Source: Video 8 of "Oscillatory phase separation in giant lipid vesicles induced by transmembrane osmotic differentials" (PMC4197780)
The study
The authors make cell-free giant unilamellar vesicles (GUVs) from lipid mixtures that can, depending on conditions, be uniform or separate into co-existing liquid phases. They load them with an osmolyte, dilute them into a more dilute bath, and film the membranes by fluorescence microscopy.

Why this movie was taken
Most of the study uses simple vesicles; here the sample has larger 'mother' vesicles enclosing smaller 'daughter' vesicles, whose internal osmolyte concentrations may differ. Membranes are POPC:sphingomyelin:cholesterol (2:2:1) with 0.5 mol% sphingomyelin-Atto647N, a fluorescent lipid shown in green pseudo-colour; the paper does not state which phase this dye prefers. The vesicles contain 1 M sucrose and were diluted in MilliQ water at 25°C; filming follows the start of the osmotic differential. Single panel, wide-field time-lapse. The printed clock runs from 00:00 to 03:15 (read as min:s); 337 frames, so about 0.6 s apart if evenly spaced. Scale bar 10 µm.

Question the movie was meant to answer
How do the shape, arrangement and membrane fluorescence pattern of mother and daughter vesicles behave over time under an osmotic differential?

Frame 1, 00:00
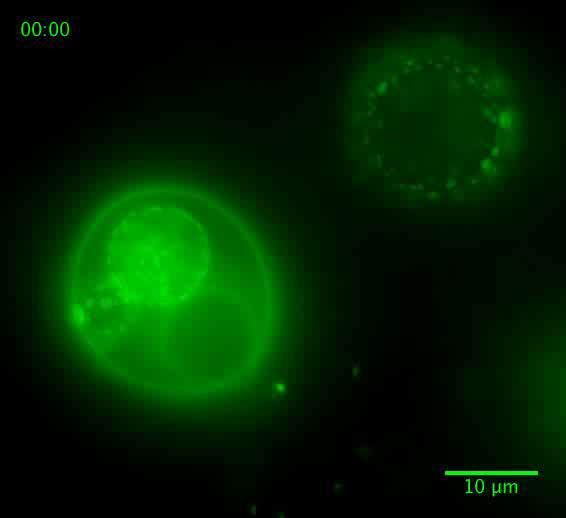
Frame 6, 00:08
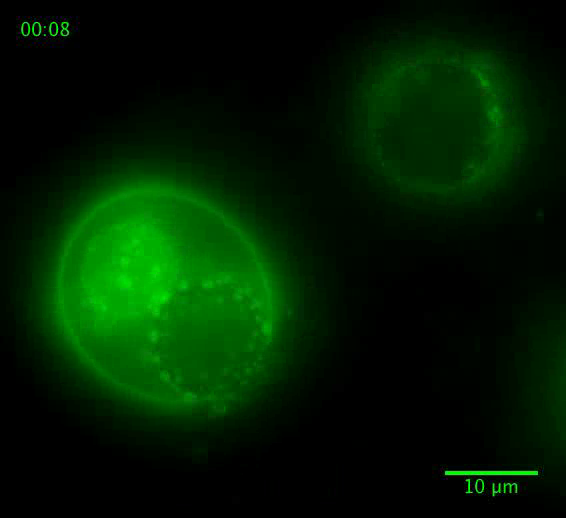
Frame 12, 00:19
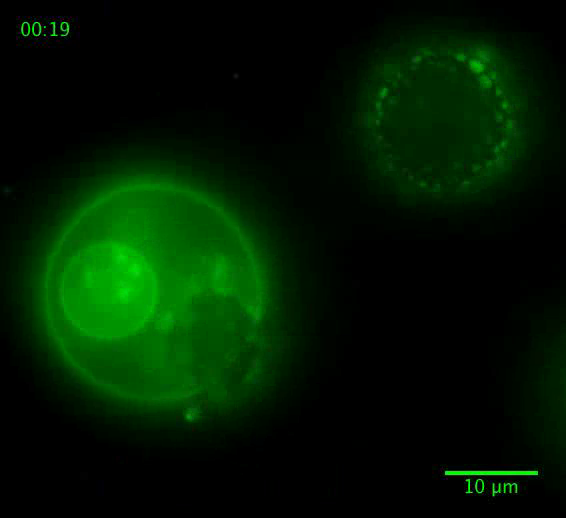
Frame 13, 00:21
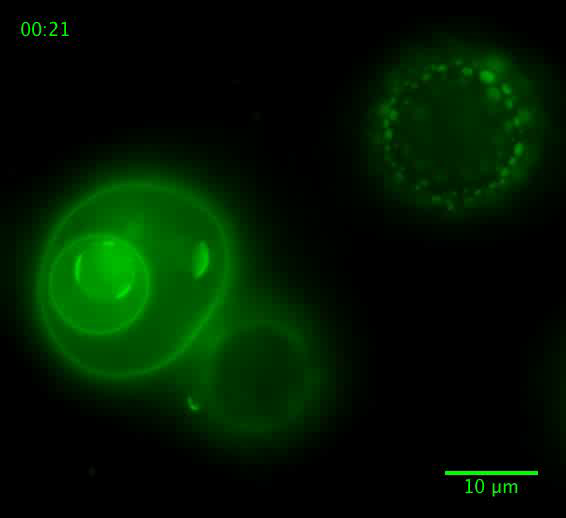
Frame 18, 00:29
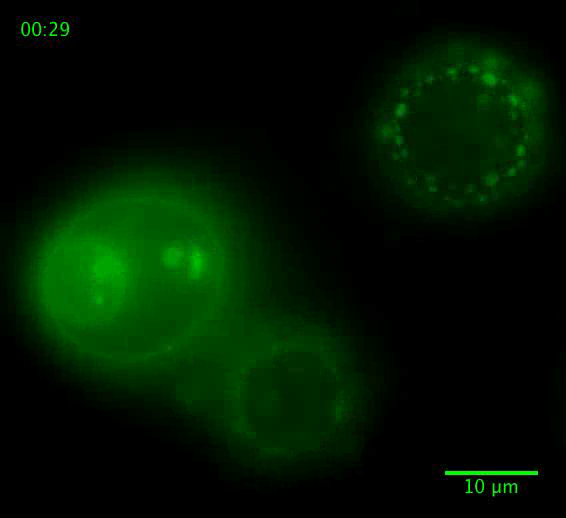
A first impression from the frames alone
A large daughter leaves the mother whole, apparently caught part-way, and the mother reseals within one sampling interval. Frames show a speckled daughter within the mother's outline at 00:15, a break in the mother's contour where the daughter straddles it at 00:19, and the daughter outside a continuous, now oval mother wall at 00:21. Inference: a micrometre-scale opening passed a vesicle at least 11-12 µm wide and closed in about 2 s or less, far beyond the small transient pores usually proposed for osmotic venting. The daughter may have plugged the hole and slowed sucrose loss. That the daughter survived and kept cycling is also notable. The opening itself is not seen.

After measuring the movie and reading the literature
A swollen vesicle ejects its inner vesicle whole
In one filmed case, a swollen artificial membrane bubble pushed out a smaller bubble that it held and showed an unbroken outline again within about two seconds, an event the original paper already shows and explains by a large short-lived hole.

What cannot be tested comes first. This is one event in one movie, in one focal plane, without dye in the lumen. The hole is not resolved, and whether the daughter plugged it is unknown.

The release is real. The daughter lies against the lower-right wall of a swelling mother for 19 s; between 00:19 and 00:21 its ring jumps about 6 µm and it sits outside. In the last frame before release the mother's rim is lost on that side; in the next it is continuous. Light beyond the rim rises only on the daughter's side just before release. A field shift at that step is too small to explain the jump.

Three corrections follow. The daughter's true diameter is about 17 µm, because early focus cut it off its equator; a lone bystander shows the same apparent growth. The wall is not newly weak at 00:19: the rim is faint and the daughter protrudes about 1 µm in all 8 frames from 4 to 11, by a bulge or by wedging. And fast resealing is less certain than it looks: the mother's section falls from 426 to 320 µm2 at release, but further to 267 µm2 over the next 5 s, while the rings of the other vesicles stay constant. She may still have leaked out of plane, or a slack closed vesicle may have changed shape. Her section grows again only later.

The best explanation is the paper's own: osmotic tension, one large transient pore, ejection, relaxation, reswelling. The main alternative is that the daughter was never inside. For it, two rigid spheres of these sizes do not fit at that position, and some glow lies beyond the rim before release. Against it, the daughter's ring lies in the mother's section, and its interior is the darkest or equal darkest of 12 lumen spots in 9 of 9 frames, though by 0-9 grey levels only.

The claim that the opening is far beyond pores usually proposed fails within the same paper. Figure 5 reports pores of 5-15 µm that close within 1 s, and in Video 7 a hole of about 8 µm is seen in one frame and not in the next (also), although at only one of three large changes viewed. Figure 6 C-E shows this very event and names it expulsion during transient pore formation; the text calls such expulsion well known. No second ejection was found in 4 other movies, sampled sparsely. The finding is right in outline and already published.

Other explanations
1. Slow extrusion or plug: D sat in, or was wrapped by, a weak or bulged wall from frame 4 on, about 14 s before release. About 20%, as a variant of the main reading. For: weak rim and protrusion in 8 of 8 frames 4-11. Against: M's section grows 390 to 426 µm2 in that time, so it cannot have leaked much; a closed wall bulged over D looks the same.
2. Overlap only (D always outside, above or below M): about 10%. For: wide-field, one plane; a rigid round 17.3 µm D at D's position would pass M's rim by 3.3-3.8 µm in frames 4-11, so two undeformed spheres do not fit; excess glow outside the rim on D's side exists before release (about 40 against 18-34 at r = 136 px, frames 8-11). Against: D's ring lies almost wholly inside M's sharp rim; D's interior is never brighter than other lumen spots (9 of 9 frames, margin 0-9), while added layers should brighten it; M shrinks in the frame D leaves.
3. Fusion or budding through M's wall: about 5%. D survives as a closed, cycling vesicle. Not tested with a second label.
4. Focus or stage artefact: about 2%. D moves about 57 px, field about 16 px in total; rim sharpness and bystander ring are steady.

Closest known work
PMC4197780 (source, opened in passages and figures): same event, same frames, same explanation. Left over: only measurements, namely D is about 17 µm, the rim is weak from frame 4, and M's section falls for at least 5 s after release; none changes the explanation.
PMC10859933 (opened in passages): osmotic cycles, internal daughters and transient pores in GUVs; daughters form inward and exchange solute; no ejection of a large daughter in the passages read.
PMC8785185 (search result only): daughters form inside GUVs, the opposite direction.
PMC11481189 (search result only): micron-sized pores and explosion under photo-oxidation.
Moroz 1997 and Oglecka 2012, cited by the source for expulsion, were not opened.

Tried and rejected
First ellipse script gave no output. Ellipse fits after frame 12 locked on to the inner daughter or D's halo. The first contour path was cut by its inner limit at 78 px in frames 13-20; redone with wider limits, frame 13 hardly changes (319 to 320 µm2) but frames 14-16 become smaller. Areas for frames 18-30 still come from the limited path. Glow-threshold map confounded in frames 1-6 by debris and a blurred neighbour. Growth of D from 12 to 17 µm rejected because the bystander changes too. My earlier argument that the volume loss matches D was dropped, because the loss goes on. Ten literature searches found no other openly licensed paper on ejection of a large daughter.

